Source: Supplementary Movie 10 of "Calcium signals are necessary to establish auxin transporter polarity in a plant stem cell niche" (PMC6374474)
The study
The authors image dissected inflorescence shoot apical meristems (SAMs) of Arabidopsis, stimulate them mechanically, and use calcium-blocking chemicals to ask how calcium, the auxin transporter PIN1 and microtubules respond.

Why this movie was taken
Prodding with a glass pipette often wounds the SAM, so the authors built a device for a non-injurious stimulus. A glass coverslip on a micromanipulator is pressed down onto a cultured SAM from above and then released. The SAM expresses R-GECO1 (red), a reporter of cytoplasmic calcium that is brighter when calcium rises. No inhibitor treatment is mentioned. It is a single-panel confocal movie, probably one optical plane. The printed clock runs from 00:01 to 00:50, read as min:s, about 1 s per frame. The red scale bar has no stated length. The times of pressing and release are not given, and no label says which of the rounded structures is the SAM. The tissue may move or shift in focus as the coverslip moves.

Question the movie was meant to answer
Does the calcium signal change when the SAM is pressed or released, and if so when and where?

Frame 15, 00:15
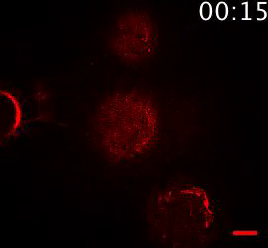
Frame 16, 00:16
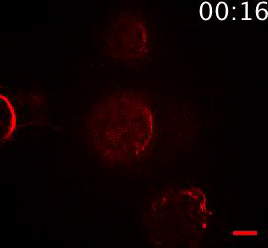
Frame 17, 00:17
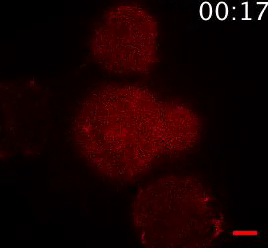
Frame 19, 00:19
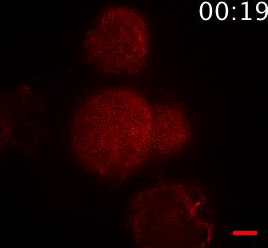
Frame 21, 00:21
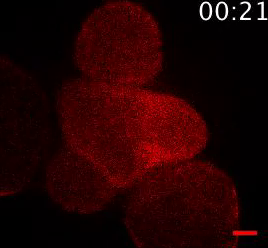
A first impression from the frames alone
Nearly the same tissue position and section gives opposite calcium states before and after 00:22. Seen: at 00:15-00:16 the meristem is narrow, lies close to where it settles after 00:23, and shares flank arcs and a jagged bud edge with the later frames, yet it is dim. At 00:23 a similar section is intensely bright. Narrow sections occur in three episodes (00:10, 00:15-00:16, 00:23 onward) and only the third carries the pulse. Inference: this is a built-in control against a plane artefact. It also suggests the cells need a threshold, accumulated or sustained load, unloading, or a delay of several seconds after an earlier push.

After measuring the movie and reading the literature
Calcium flash only after the final coverslip release
In this one movie of a pressed plant growing tip, two early narrow views of the tip showed no calcium flash and the third did, at the moment the paper says the glass was lifted; the early views are not close enough matches to show that the cells need a threshold load.

The test this claim needs most, a record of coverslip height, force and focus, could not be run, and the match between early and late sections came out against the claim.

The shoot tip is pressed from above by a glass coverslip and let go. The first reader saw the meristem dome look narrow three times, near 00:10, at 00:15-00:16 and from 00:23, with only the last bright in calcium reporter.

That count holds: 1 of 3 narrow episodes is bright, in one meristem and one movie. Averaged over the dome, signal stays between 51 and 96 in all of frames 1-21, exceeds 110 in all of frames 22-40, peaks near 206 and returns to 62. Relative to the neighbouring bud the dome is 1.91 at frame 10, 2.35 and 1.65 at 15-16, and 5.03 at the peak.

Frames 15-16 are not nearly the same section. The lower bud is smaller than at 23-25 while the upper organ is larger, and a bright edge arc is far stronger. Outside the dome they match the settled pose at 0.856 and 0.842; frame 10 matches better at 0.914, and frame 23 reaches 0.974. Frame 16 is partly dimmed overall.

A cleaner control is frames 24-50, where the tissue hardly moves yet the dome goes from 131 to 206 to 62. Focus did not make the pulse.

The paper reports the main contrast: no rise on pressing, immediate rise on release. Its Supplementary Fig. 11 prints 'press' on 00:01 and 'immediately release' on 00:22 of this movie, and the mean of six experiments from three meristems rises at the release arrow.

Against a simple release reading: the dome brightens from 64 to 96 before the pulse, while the section changes; the first bright patch, at 22, appears while the section is still wide; and the legend describes panel f as pressed although the image says released. A one-second delay after the flattening at 21 cannot be separated from release. The bud also rises somewhat during the pulse.

A threshold, sustained load or long delay is untested. A brief lift at 10 or 15-16 is possible, but sliding, tilting or refocusing would look alike. Thresholds and summation are measured in flytrap hairs, not here. The two pipette movies opened have no earlier partial stimuli.

Verdict: brightness contrast seen and already published in its main form; matched section not confirmed; cause of the early narrowings unknown.

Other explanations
1. Brief or partial unloading at 10 or 15-16 was too weak for calcium (threshold, load size or duration). FOR: dome width at 15-16 (66-72 px) is near rest (71) and below frames 14 and 17 (85, 101); frame 10 is the best early pose match, 0.914, and is dim. AGAINST: organs change in opposite directions, and a slide, tilt or refocus looks the same. About 10%.
2. Delayed response to an earlier push. FOR: onset at 22 is 1 s after the strongest flattening (21) and 5 s after the widening at 17. AGAINST: the pooled mean (6 experiments, 3 SAMs) is nearly flat from press to about 20 s; it has a small bump near 17 s, and its spread after release is wide. About 8%.
3. Spontaneous oscillation by chance. Fig. 3a peaks come about every 20 min and last minutes, against about 19 s here. About 1%.
4. Focal-plane artefact for the whole contrast. AGAINST: 131 to 206 to 62 at near-fixed geometry. Under 1%.
5. Shading hides an equal pulse at 15-16. AGAINST: dome/bud ratio 2.35 and 1.65, against 5.03 at peak. Under 1%, though a small rise at 15 is not excluded.

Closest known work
Nearest opened: PMC6374474 (the source). Same specimen and same result, dim while pressed and bright on release. What is left as new is only that the section narrowed twice earlier without a pulse; the threshold reading stays untested. PMC7351144 (opened, passages; Venus flytrap): sub-threshold deflections add up, deflection rate matters, sustained displacement does not, and an action potential can fire during the return. It is the nearest threshold case, but reads action potentials in a sensory hair under measured force. PMC7570281 (opened, passages): root touch calcium, monophasic after liquid addition, no release passage found. PMC13156700 (opened, passages; Torenia stigma): touch calcium, no release test found. PMC10511701 (keyword read, no match on release). PMC4659900 (abstract only): SAM as a pressurised shell. Searches for touch-versus-release calcium in leaf epidermis returned no open paper on it; I recall such work as a lead only.

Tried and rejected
Focal-plane artefact: rejected by the pulse at near-fixed geometry. Saturation: at most 1.4% of dome pixels. 15-16 as a matched section: rejected. First core/bud ratio: insensitive to the ring at 23-24, replaced. Fixed-threshold dome areas at 12, 18 and 20-22 merge neighbouring organs; half-maximum areas at 12, 21 and 22 may too; neither is used for size. Disc centres for frames 12-22 in a check were set partly by hand. Row-wise shifts to time movement within a frame were noisy and are not used. Press/release repeat: no other movie.

